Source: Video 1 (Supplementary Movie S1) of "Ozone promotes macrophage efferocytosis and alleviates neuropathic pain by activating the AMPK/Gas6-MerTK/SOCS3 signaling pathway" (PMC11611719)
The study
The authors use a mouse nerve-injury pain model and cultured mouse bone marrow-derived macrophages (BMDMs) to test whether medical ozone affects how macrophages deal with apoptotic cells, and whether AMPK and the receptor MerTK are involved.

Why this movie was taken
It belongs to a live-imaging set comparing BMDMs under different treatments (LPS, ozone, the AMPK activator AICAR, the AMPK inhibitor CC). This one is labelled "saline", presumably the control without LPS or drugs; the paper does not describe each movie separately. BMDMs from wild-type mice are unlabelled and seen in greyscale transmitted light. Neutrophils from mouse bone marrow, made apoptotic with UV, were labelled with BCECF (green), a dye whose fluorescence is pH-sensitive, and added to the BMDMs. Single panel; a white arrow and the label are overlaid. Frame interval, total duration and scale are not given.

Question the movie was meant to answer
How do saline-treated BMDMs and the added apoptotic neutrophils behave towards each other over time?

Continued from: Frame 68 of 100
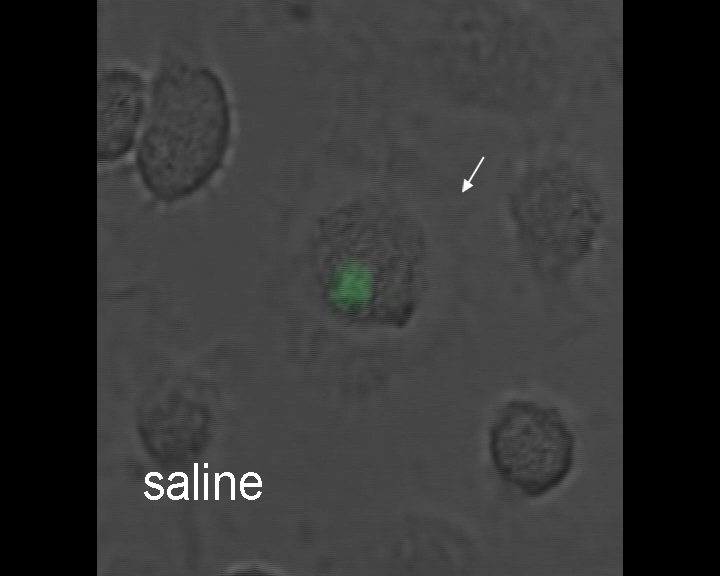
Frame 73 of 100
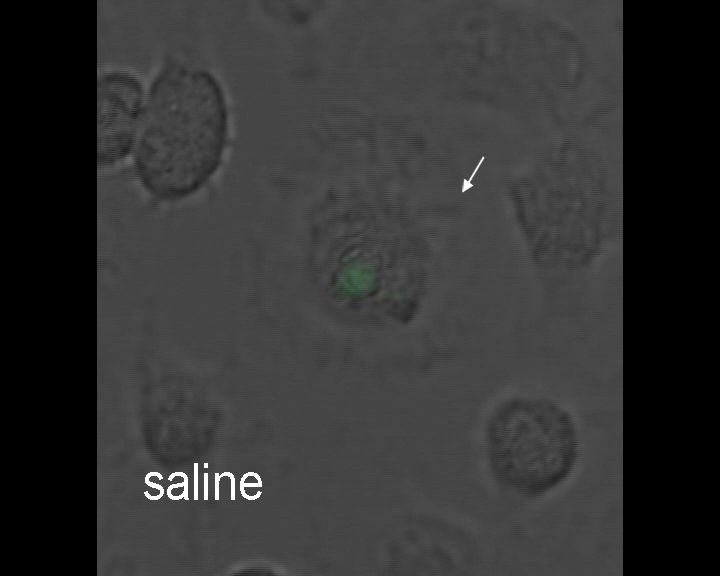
The central macrophage may now be acidifying the first corpse, whose BCECF signal falls step by step to roughly half after staying strong for most of the movie. The corpse creeps only slightly inward and stays within the granular body's outline, so loss of position does not explain the fade. Curved dark lines appear along its inner side by the end, perhaps a phagosome margin or membrane folds. Together these make ingestion and early phagosome maturation more plausible than before, but dye leakage remains possible, and a softer rim on one distant macrophage means focus may contribute. No closing cup was resolved.

The second corpse's remnant persists as a dark corner, so its fate is still uncertain. On the flank facing the nearest neighbour, looped ruffles rise and then fade as folds gather on another side, showing that this macrophage continues actin remodelling while handling its cargo. The neighbour flattens into a broader sheet with a straighter edge.

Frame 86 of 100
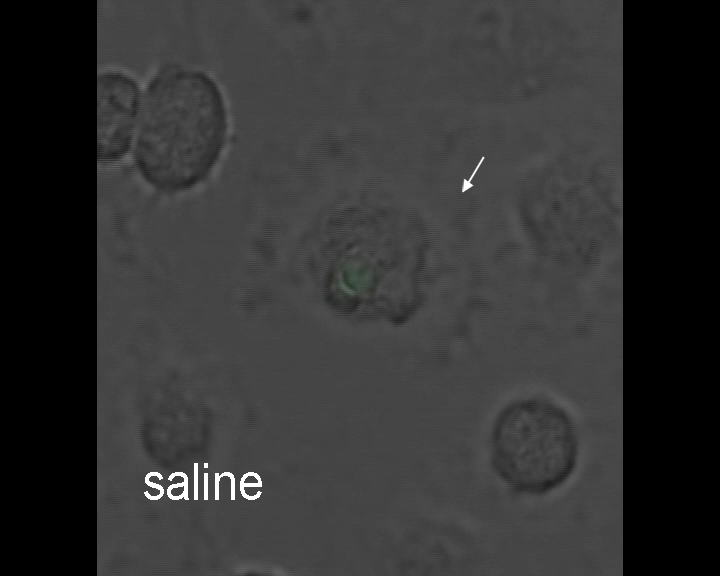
The central macrophage probably now holds the first corpse in an ingested, acidifying compartment. Its BCECF signal keeps falling, to a faint patch, while the corpse stays almost still. Over the same period a bright-and-dark crescent appears along its outer side and persists to the end, with a thick dark lobe building just beyond it. A phagosome boundary with macrophage cytoplasm on its outer side would look like this, and lysosomal fusion would quench the dye. The crescent could also be the shrinking corpse's own edge, and leakage or bleaching could contribute to the fade, so neither sealing nor acidification is proven.

A pale, rounded area lies beside the second corpse's dark corner, clearest midway, so that corpse may persist as a rounded body rather than having collapsed, as I suggested.

The granular body becomes more compact and sharply outlined, while small ruffled patches still scatter around the thin margin. The nearest neighbour loses its straight edge and becomes rounder, without touching a labelled corpse.

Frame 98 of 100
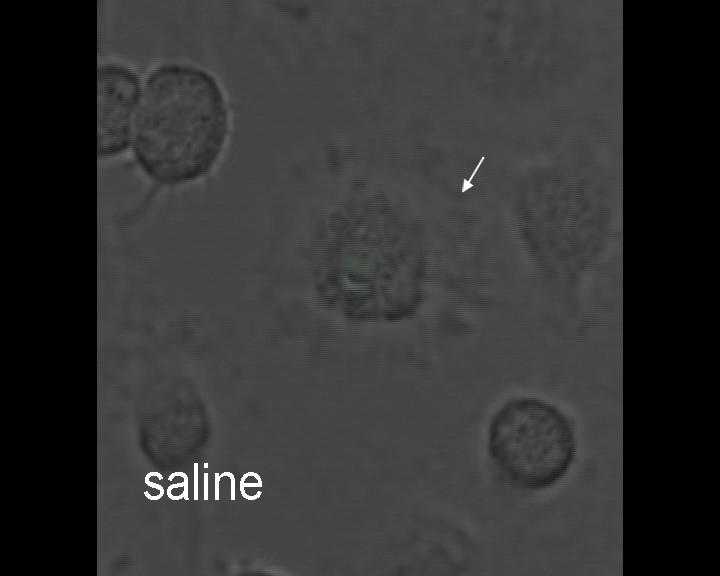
The central macrophage now appears to have both corpses within its granular body, strengthening the case for completed uptake, though no sealing event was resolved. The first corpse's BCECF signal fades to barely detectable while its bright crescent persists at nearly the same place. The thick dark lobe beyond the crescent thins and becomes patchy, and by the end the notch between the two corpse sites has filled, leaving granular material continuous along that edge. This fits macrophage cytoplasm spreading around an internal phagosome and contents becoming acidic, but a corpse lying over the cell and leaking dye could look similar.

The second corpse's dark corner softens into a rounded edge around the pale area, more consistent with a retained body than complete collapse. Its own phagosome remains unproven.

The nearest neighbour narrows to a tapered tail again, and a distant macrophage extends thin processes, so baseline motility continues away from the labelled corpses.

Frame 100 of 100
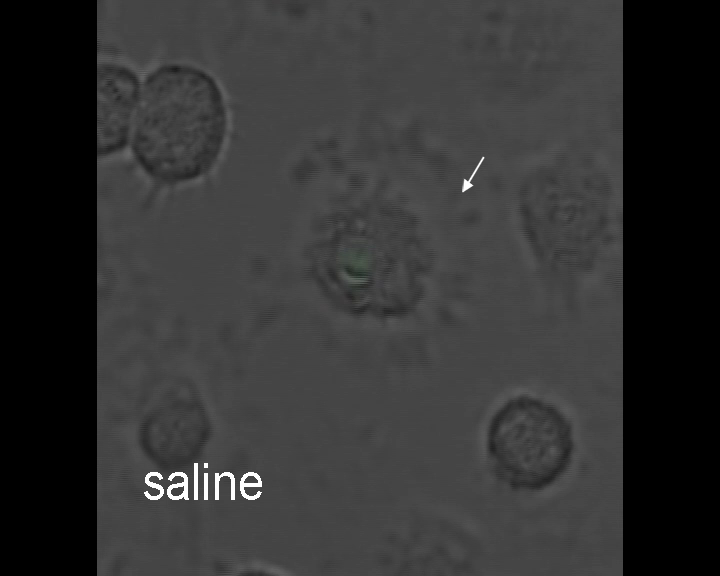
The central macrophage ends the movie with both corpse sites inside its granular body, and the first corpse is probably in an acidic phagosome. That corpse stays in place with its crescent, and its faint BCECF signal stops falling and may rise slightly. A plateau would fit a compartment that has already acidified, but depleted dye or a small focus change could also explain it. In the last frame, a curved dark contour sharpens outside the crescent, suggesting macrophage cytoplasm beyond the corpse; a surface fold remains possible. The second corpse's pale, rounded area also persists.

The granular body becomes shorter and rounder as ruffled patches gather beyond its end opposite the second corpse, so edge remodelling continues after probable uptake. A distant macrophage shortens its long process.

Overall, this saline macrophage captured and gathered its corpses long before probable ingestion. Because neither sealing nor pH was measured directly, completed efferocytosis remains an inference.

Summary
Macrophages find apoptotic cells by probing with actin-driven protrusions, tether them through receptors that recognise phosphatidylserine (MerTK via Gas6 or protein S, known from other work), then engulf and acidify them. Here one saline-treated macrophage handled two BCECF-labelled neutrophils. The frame interval is unknown, so times are frame numbers.

The first corpse lay at the macrophage's margin from frame 1; the second settled nearby at frame 2 and reached the granular cell body by frame 8. Both then stayed round and apparently outside for a long period, while ruffles came and went without forming a resolved cup. From about frames 33 to 44 the first corpse slid toward the second, probably on cortical flow.

The second corpse lost about 95% of its BCECF signal by frame 30 while still fully dark-rimmed. From about frames 33 to 41 its rim paled only where it faced the cell body; the ring broke up by about frame 51 and the separate outline was lost by frame 68. The first corpse's signal fell by half by frame 11, then recovered to roughly 70% as its halo changed, which suggests a change in height. It lay within the cell body's outline by frame 55, stayed bright until about frame 68, dropped fastest over frames 70–74 and was a faint remnant by frame 90, consistent with acidification after uptake.

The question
The movie answers this partly. The saline macrophage held both corpses, gathered them toward one end of its cell body and probably ingested them, after a long delay. Holding is clear in frames 3–11 and gathering in frames 33–55. Uptake is an inference from the second corpse's one-sided rim loss (frames 33–68) and from the first corpse's fading signal with a persistent crescent (frames 73–100). No cup closure was resolved, although targets can also sink into macrophages without a raised cup (PMC8191298). Leakage or bleaching could also dim BCECF. The neutrophils showed no clear movement of their own. With one macrophage engaging two corpses and no treated cells for comparison, the movie cannot give a clearance rate or test ozone, AMPK or MerTK.

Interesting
1. The second corpse dimmed before apparent uptake, while the first stayed bright. It may have become leaky or acidic inside, in which case BCECF loss alone would overstate phagosome acidification. In the companion LPS+ozone movie a round corpse, apparently not ingested, lost its remaining signal within a few frames, and in the LPS movie a corpse held at the surface brightened instead. I am confident of the order but not the cause. A tandem pH reporter, which separates uptake from acidification (PMC11024195), and a membrane-integrity dye would distinguish these.

2. Both corpses converged on one end of the cell body as the second began to lose its inner rim and before the first dimmed. The macrophage may transport cargo to a preferred uptake site. Convergence is clear, the mechanism a guess. LifeAct imaging, inert beads and myosin II inhibition would test it.

3. Three surrounding macrophages drew in and ended rounder (frame 1 against frames 11–100), two losing most of their spikes and one keeping short ones, while the nearest neighbour kept cycling and the corpse-bearing cell kept a broad, ruffled margin. Imaging stress could cause the rounding, and corpse contact might sustain spreading. Macrophages without a visible labelled corpse also became more compact in the companion ozone movie, so saline is not required. I am confident of the rounding but not of any link to corpses. Corpse-free cultures, lower light doses and shape measurements in many cells would test this.

